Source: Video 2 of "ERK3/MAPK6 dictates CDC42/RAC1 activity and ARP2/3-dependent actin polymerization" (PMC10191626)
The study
The authors deplete ERK3, an atypical MAP kinase, in human mammary epithelial and breast cancer cells and test what it does in the actin cytoskeleton, Rho GTPase activity and cell movement.

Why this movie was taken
It is one of two control movies (Videos 1 and 2) to be compared with two ERK3-knockdown movies (Videos 3 and 4). The cells are MDA-MB231 human breast cancer cells carrying a control shRNA (shCo), on collagen-coated chamber slides at 37 °C. Green is GFP; the methods say GFP-actin, the figure legend only GFP, so which is unsure. Single panel, confocal, 10x objective, field about 1500 µm wide, one frame every 30 min for about 20.5 h (clock printed in h:min:s). Cells were tracked automatically in Imaris; the coloured lines are tracks, apparently coloured by time from blue (early) to red (late). The small pale dots are probably the software's cell spots (not stated). Scale bar 100 µm.

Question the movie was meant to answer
How do control cells move over about 20 h (speed, path and net displacement), as a reference for ERK3-depleted cells?

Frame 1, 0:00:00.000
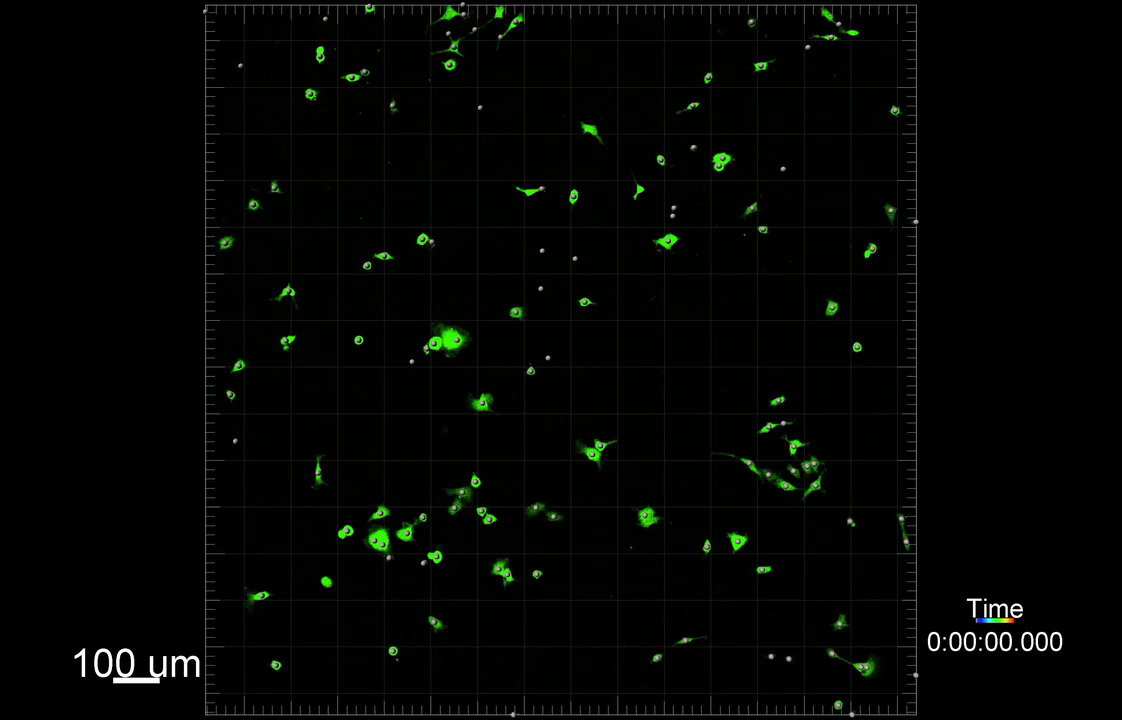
These are MDA-MB231 cells, a mesenchymal-like breast cancer line that typically migrates as single cells. On collagen, such cells grip the matrix through integrins. Rac1 and Cdc42 drive branched actin assembly that pushes the front forward, while RhoA and myosin II contract the body and release the rear. A cell travels far only if it keeps one dominant front; competing fronts make it turn or stall. The experiment asks how ERK3, an atypical MAP kinase, feeds into this machinery. The control shRNA should leave ERK3 in place, so these cells set the reference for speed, path and net displacement.

At time zero the cells are sparse and mostly separate, with open collagen around them, so crowding should limit few of them. They are in mixed states: many are small and compact, some are spread with ragged, probably lamellar margins, and others are spindle-shaped with long, thin processes, including several in a loose group. The compact cells could be poorly spread, preparing to divide or dying; one frame cannot tell. Touching pairs may be daughters or just neighbours. GFP brightness varies widely, probably reflecting expression level more than actin assembly. Elongation suggests polarity in some cells, but no tracks have accumulated, so movement is still unmeasured.

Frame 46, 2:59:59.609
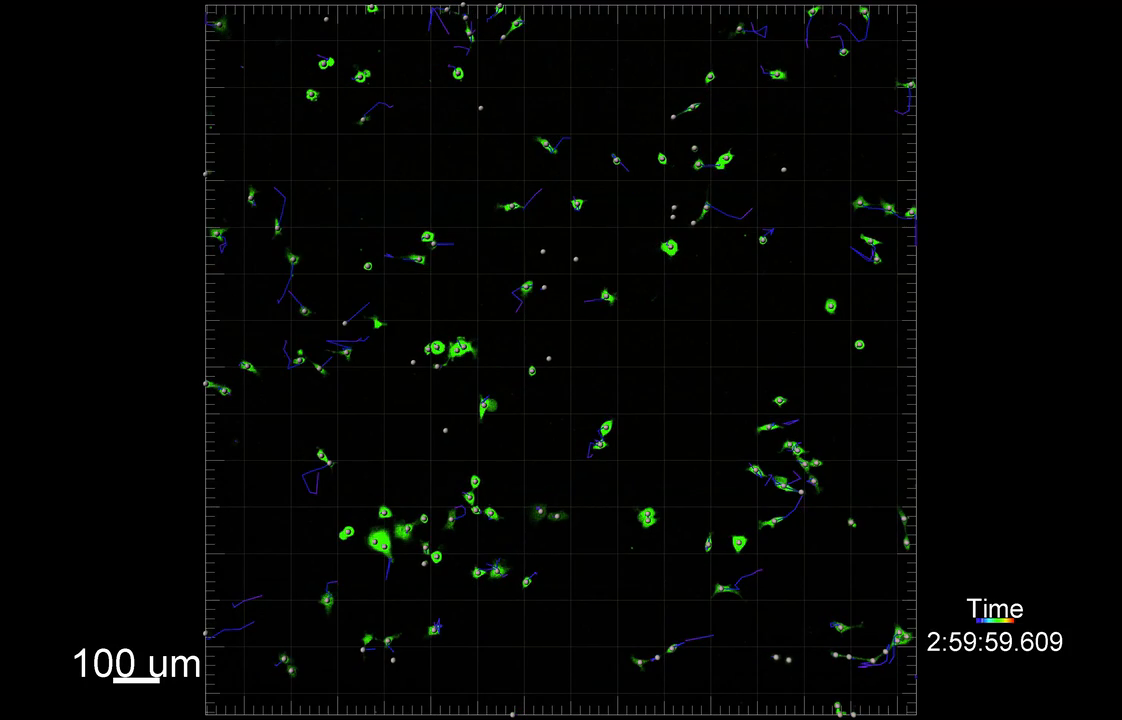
The cells have sorted into movers and stayers. Spread or spindle-shaped cells have crawled up to roughly 100 µm in 3 h, about 30 µm/h for the fastest, while many compact cells and several large, bright ones have hardly left their places. Tracks point in all directions, which argues against a shared guidance cue and fits random, self-polarised migration. Some cells hold one course, so probably one Rac-driven front dominates; one spindle cell instead loops back almost to its start, as expected when a new front takes over.

Shape change alone does not carry a cell away: one spread cell elongates and then shortens almost in place. In the spindle group, one long process is withdrawn within the first hour, probably by actomyosin contraction, and another cell leaves.

At least three compact cells become two, by about 1, 2:30 and 3 h, and their partners spread or elongate and move, so these were probably mitoses. Another round cell respreads within 30 min. Compactness can therefore be temporary. Tracks drawn from 30-min steps miss shorter turns.

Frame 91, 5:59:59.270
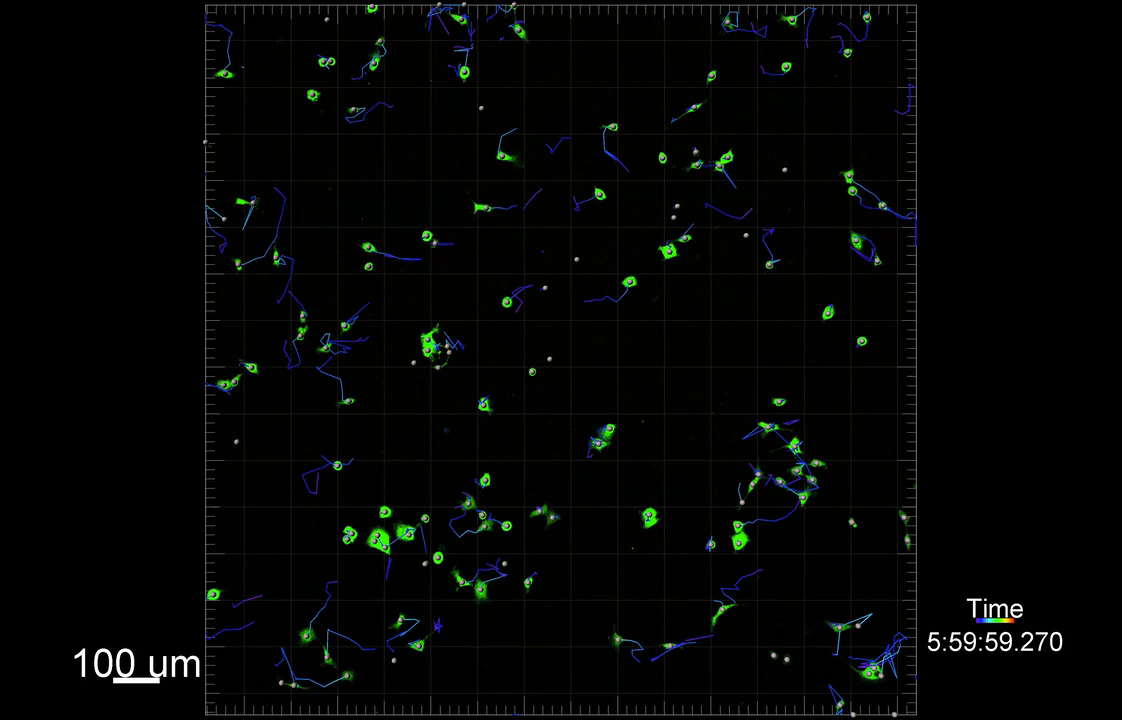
The cells keep exploring individually: several migrating cells add another 70 to 130 µm in 3 h, so the pace holds, still without a common direction. More tracks now bend, so net displacement is falling behind path length.

Making a protrusion is not the same as migrating. One large, bright cell pushes out a long process by 5 h and withdraws it by 6 h without leaving its place; adhesions at the tip probably failed to hold against actomyosin pulling.

Cells also switch state. Two previously spread or elongated cells round up, while a rounded cell touching a neighbour respreads within about 30 min. A compact doublet separates more clearly and then spreads, probably after division. Other compact cells stay round and in place for the whole 6 h, too long for ordinary mitosis, so poor adhesion, arrest or dying is likelier.

Some straight track segments joining neighbours in the bright clusters are probably identity swaps, which would inflate speed.

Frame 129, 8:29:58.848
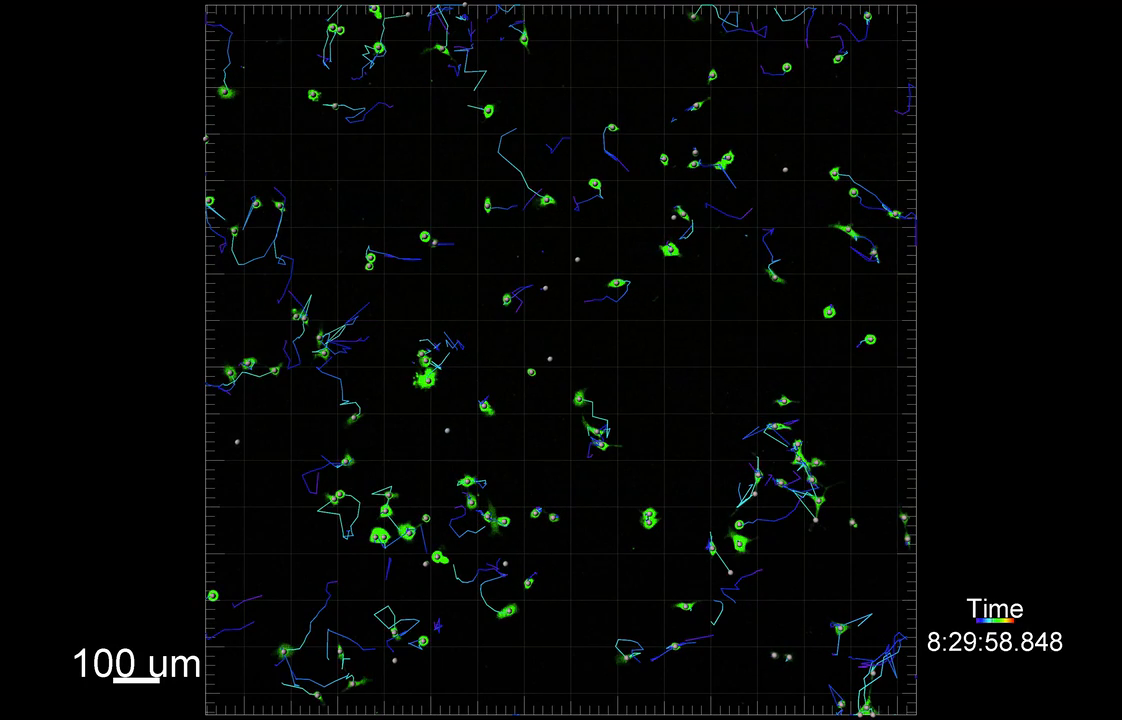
Migration here comes in bursts, set by when a cell gains or loses its front. The clearest case is a cell that at 6 h carried a faint fan, probably a thin lamella, to one side of its previous course. It turned that way, covered roughly 140 µm by 8 h, faster than the earlier estimates, then stalled. A new Rac-driven front probably redirected it, and weakening of that front may explain the stop.

Two neighbours stretch into long spindles by 7 h, then part. One pulls in and travels on; the other shortens, crawls up to a round cell and by 8:30 is compact against it. Its track ends just before it touches although the cell is still there, so contact can cut a path short.

A tight cluster loosens into three visible cells, one of them moving off, which suggests weak cell-cell adhesion; division or overlapping cells could explain the third. Several compact cells and a bright doublet still stay put. Some tracks end on spots with no visible cell, making those paths less reliable.

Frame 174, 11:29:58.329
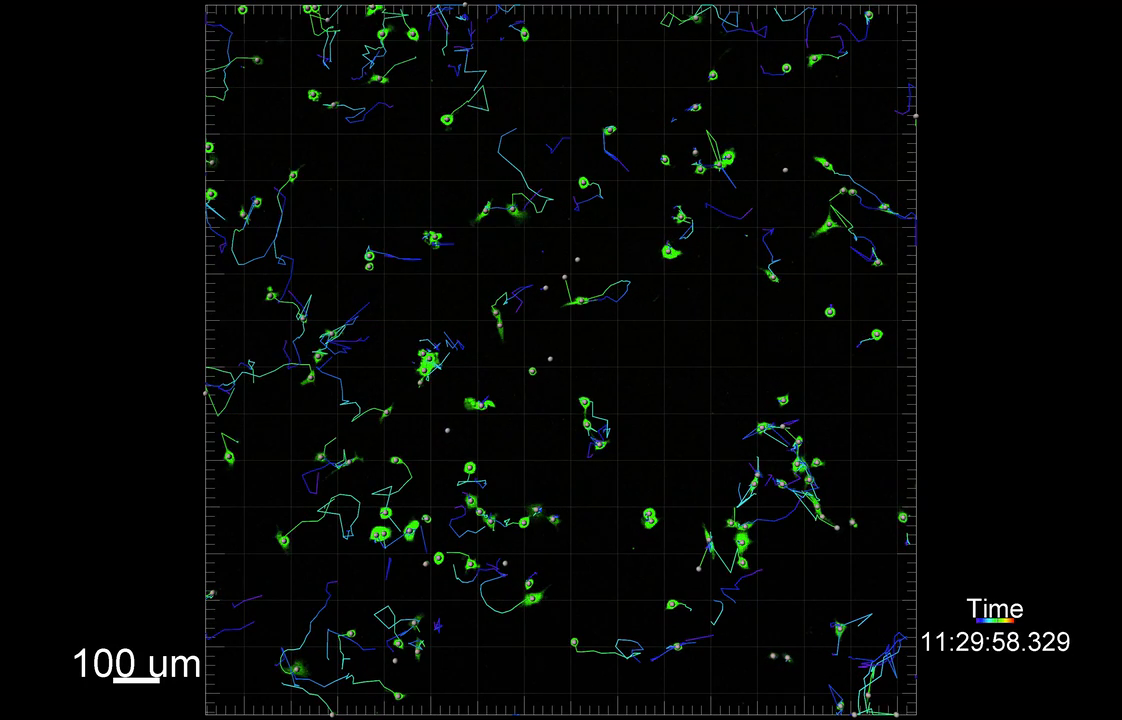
Cells are leaving and re-entering the motile state, so few keep one speed. One cell holds a nearly steady course for 3 h and gains about 140 µm, probably because one Rac-driven front stays dominant; the loop drawn before that course is probably an identity swap with a dimmer cell that had left its side. Another covers roughly 75 µm by about 10:30, then nearly stops.

In a compact doublet, one cell elongates from about 9:30 and crawls off, ending about 70 µm from its partner, which stays round in place. They are not sisters: the one that leaves is the cell that had crawled up to this round neighbour at about 8:00-8:30. It paused in contact for 1-2 h, then rebuilt a front and adhesions, while the stationary cell never did.

A round cell lengthens by 10:30, is two cells by 11 h, and both look ragged and spread by 11:30. That timing fits mitosis, with daughters quickly regaining grip on collagen.

Elsewhere a compact cell extends a faint, broad lobe, probably a lamella, and ends stretched without travelling. A three-cornered cell probably has competing fronts; its sharp track zigzags may be linking errors. The bright isolated doublet remains stationary.

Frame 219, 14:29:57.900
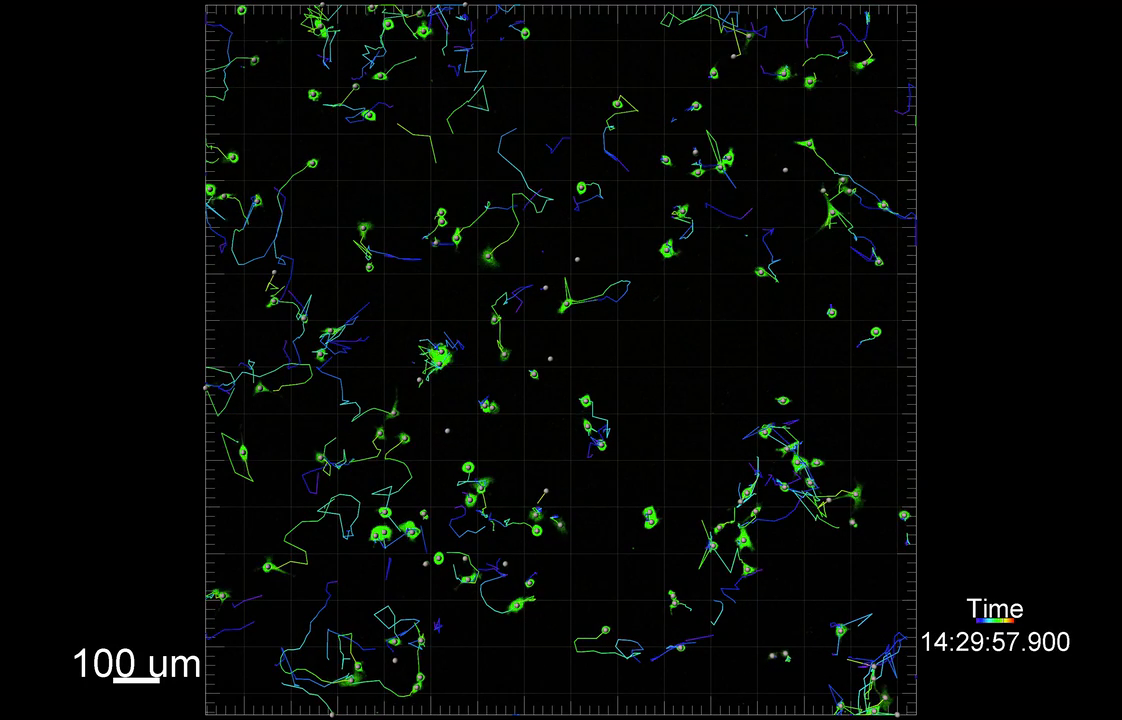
The motile cells are still polarising, but several reverse their fronts, so path length outgrows net displacement. One spread cell crawls about 60 µm by 12:30, then doubles back and ends roughly 30 µm from its 11:30 position. Another turns back at about 12:30-13:00, with a new Rac-driven front probably arising at its former rear. Reversal need not mean slow movement: other cells still cover about 100 µm in 3 h, one behind a faint, broad, probably lamellar fan.

Two cells meet by 12:30, stay in contact for about an hour, then separate by 14:00 and move on. This supports weak cell-cell adhesion; contact inhibition of locomotion could drive the parting, but one encounter cannot show it.

In a round doublet, one cell respreads from about 13:30 and crawls off while its partner stays round. As in the earlier pair, the one that leaves is a visitor: it had crawled up to its stationary neighbour by about 7 h and rested there for some 6 h. Another round cell lengthens by 14:00 and is two cells by 14:30, which fits mitosis. The bright isolated doublet remains in place.

One track ends where its compact cell moves about 60 µm in 30 min, so the fastest moves are easily lost, which would understate net displacement. MDA-MB-231 cells are known to defeat automated tracking by abrupt motion (PMC4049640).

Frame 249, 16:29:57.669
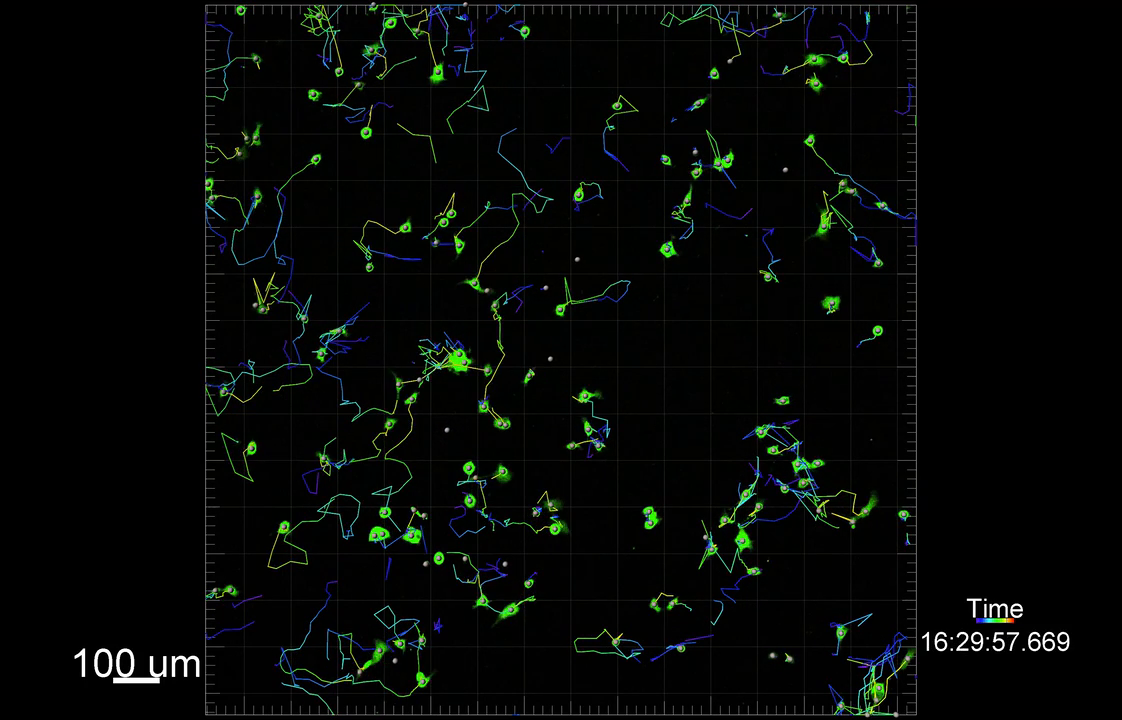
The control cells still alternate between driving one front and pausing. One cell that has turned back on its course covers about 80 µm in the first hour, then almost stops, so its new front probably weakened. Three neighbouring cells all advance the same way, the fastest gaining roughly 80 µm. Chance or local guidance could explain this, since the rest of the field still shows no common direction.

A compact cell whose short track suggests little earlier movement brightens by 15:00, then flattens into a broad, ragged shape without travelling. This tempers the earlier reading of long-lasting roundness: at least some such cells can rebuild adhesions, although division remains possible here. The bright isolated doublet stays put, while the bright, crowded cluster drifts about 40 µm, staying together.

Another cell crawls roughly 75 µm toward two neighbours by 16:00 and seems to back away by 16:30. Its track probably jumps to a neighbour while a cluster track jumps to it, supporting suspected identity swaps.

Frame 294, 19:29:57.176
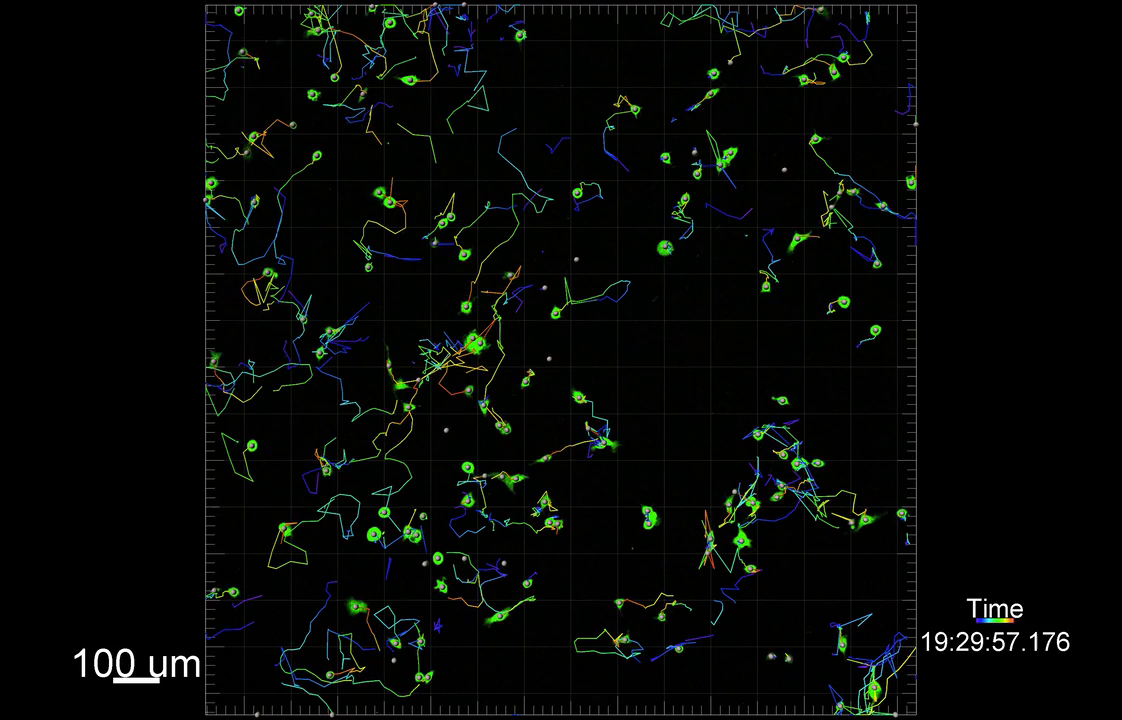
Late in the recording the control cells still polarise and crawl, with only a modest slowing: the median cell moves about 7 µm/h, against about 12 µm/h in the first 4 h, while the fastest tenth still exceed roughly 35 µm/h. A cell with a broad, faint, probably lamellar margin advances roughly 100 µm, mostly on one course, as expected if one Rac-driven front keeps winning. Another covers about 85 µm after a brief stretched phase. A spindle cell beside the bright cluster shifts its body forward, with a thin process behind it at first and a long one ahead of it by 18:30-19:00. At 19:30 a neighbour that had been round is spread and bright beside it.

One cell travels more than 100 µm by 18:00, about 75 µm of it in a single 30-min step that its track misses, and rounds up as it does so. By 18:30 it lies beside a cell that was already there, about 50 µm away, at 18:00, so this pair is a meeting and not a division.

Spreading can be temporary: a broad cell, probably the one that flattened earlier, ends compact after little travel. A large cell that has stayed put since the start rounds up by 18:00 and is a broad, diffuse disc by 19:30. The isolated doublet and several round cells still stay put. The cluster drifts another 45 µm or so, and long, straight links around it probably reflect identity swaps rather than fast cells.

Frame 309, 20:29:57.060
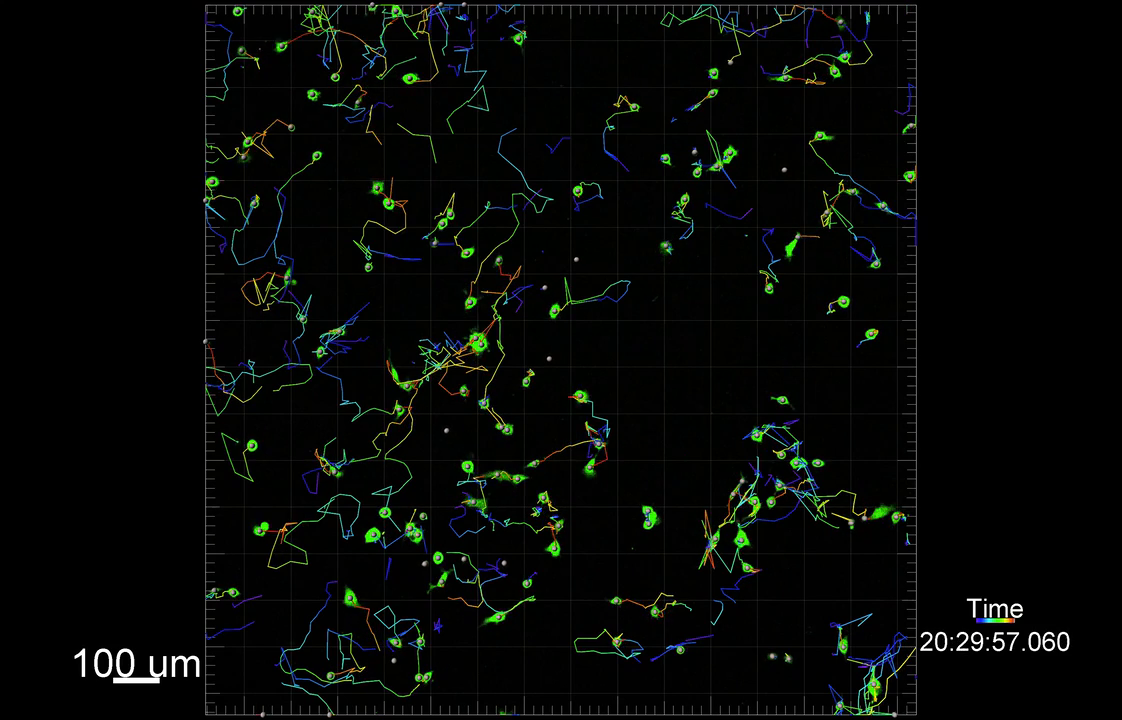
The control population ends as it has behaved throughout: some cells drive a front while others stay put, still without a common direction. The fastest single cell stretches, then has covered about 80 µm in this hour, while others gain about 40-50 µm. A touching pair pulls apart, and another compact cell flattens into a faint, ragged shape within 30 min without travelling.

The spindle cell beside the cluster and its bright, newly spread neighbour overlap into one mass by 20:00, with the long process still extending from it. The spindle may have pulled its body back along that process, but the neighbour crawling over it would look the same.

The large, stationary cell that had rounded and then broadened into a disc dims to about a third of its 19:00 signal by 20:00 and about a quarter by 20:30, when it is small and faint. Swelling followed by fading in place makes dying with loss of GFP likely, though detachment or leaving the focal plane could look similar. The isolated doublet remains in place.

The reference is therefore bursty, heterogeneous migration with often modest net displacement; ERK3's contribution requires the knockdown movies.

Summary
MDA-MB231 cells crawl individually, probably by Rac-driven protrusion at a dominant front, adhesion to collagen and RhoA-myosin contraction at the rear; none of these activities was labelled. At 0 h compact, spread and spindle-shaped cells coexist on open collagen. By 3 h some have crawled up to about 100 µm while others have barely moved, and at least three compact cells have become pairs, consistent with division. From 6 to 11:30 tracks bend, and motility comes in bursts: one cell covers about 140 µm in 2 h and then stalls, while another holds a course for about 140 µm in 3 h. Between 11:30 and 16:30 several cells double back, probably by switching fronts. Throughout, some round cells respread or divide while others stay put; cells also meet, rest against each other and part. Motility persists, slightly slower, to 20:30, when the fastest cell still covers about 80 µm in an hour and one stationary cell swells and fades, probably dying. No field-wide direction emerges.

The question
Partly answered. Control cells migrate in heterogeneous bursts without a common direction. Over unambiguous 30-min steps the median cell moves about 9 µm/h, the fastest tenth exceed about 39 µm/h, and nearly half of the steps are under 4 µm. The median falls from about 12 µm/h in the first 4 h to about 7 µm/h after 16 h. Rare bursts reach about 75 µm in one 30-min step, and the tracks tend to break there. Paths straight at 3 h are bent or looped by 6 and 11:30, and reversals at 14:30 and 16:30 leave net displacement well below path length in several cells. Identity swaps inflate speed or invent loops, broken tracks understate displacement, and 30-min sampling misses short turns; abrupt motion and place-swapping are known problems in tracking this line (PMC4049640). Measured the same way, the other control movie gives about 10 µm/h and the two knockdown movies about 6 and 7 µm/h, which points to slower movement without ERK3, but from two movies each.

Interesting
1. In two compact doublets the cell that leaves is a visitor, not a sister. A migrating cell comes up to a stationary round cell, rounds up, rests in contact for 1-2 h in one case and about 6 h in the other, then respreads and crawls away (by 11:30 and 14:30); the stationary cell stays. Contact may switch a migrating cell off for a time, or its front may fail by chance there. Confidence is fairly high for the behaviour, low for the cause. Follow many encounters every 5 min with membrane and paxillin labels, and compare pause times with and without contact.

2. Some round cells and the bright isolated doublet stay in place for many hours, the doublet through 20:30. The doublet is the same bright object that put out a long process at 5 h and withdrew it, so it can protrude without travelling. Arrest, poor adhesion, failed separation or damage from high GFP could explain such cells. Persistence is clear, cause unknown. Combine a cell-cycle reporter, a death dye and a membrane label, and compare GFP levels.

3. The bright central cluster begins as a broad spread cell beside a round one, shifts one way until about 11 h, then drifts back roughly 110 µm by 20:30 while staying together, so its net displacement is only about 70 µm. It could be weakly cohesive cells moving together or a large multinucleated cell. Confidence in the drift is fairly high, in its makeup low. Nuclear and membrane labels at higher magnification would distinguish these; if it is multicellular, disrupting adhesion would test cohesion.

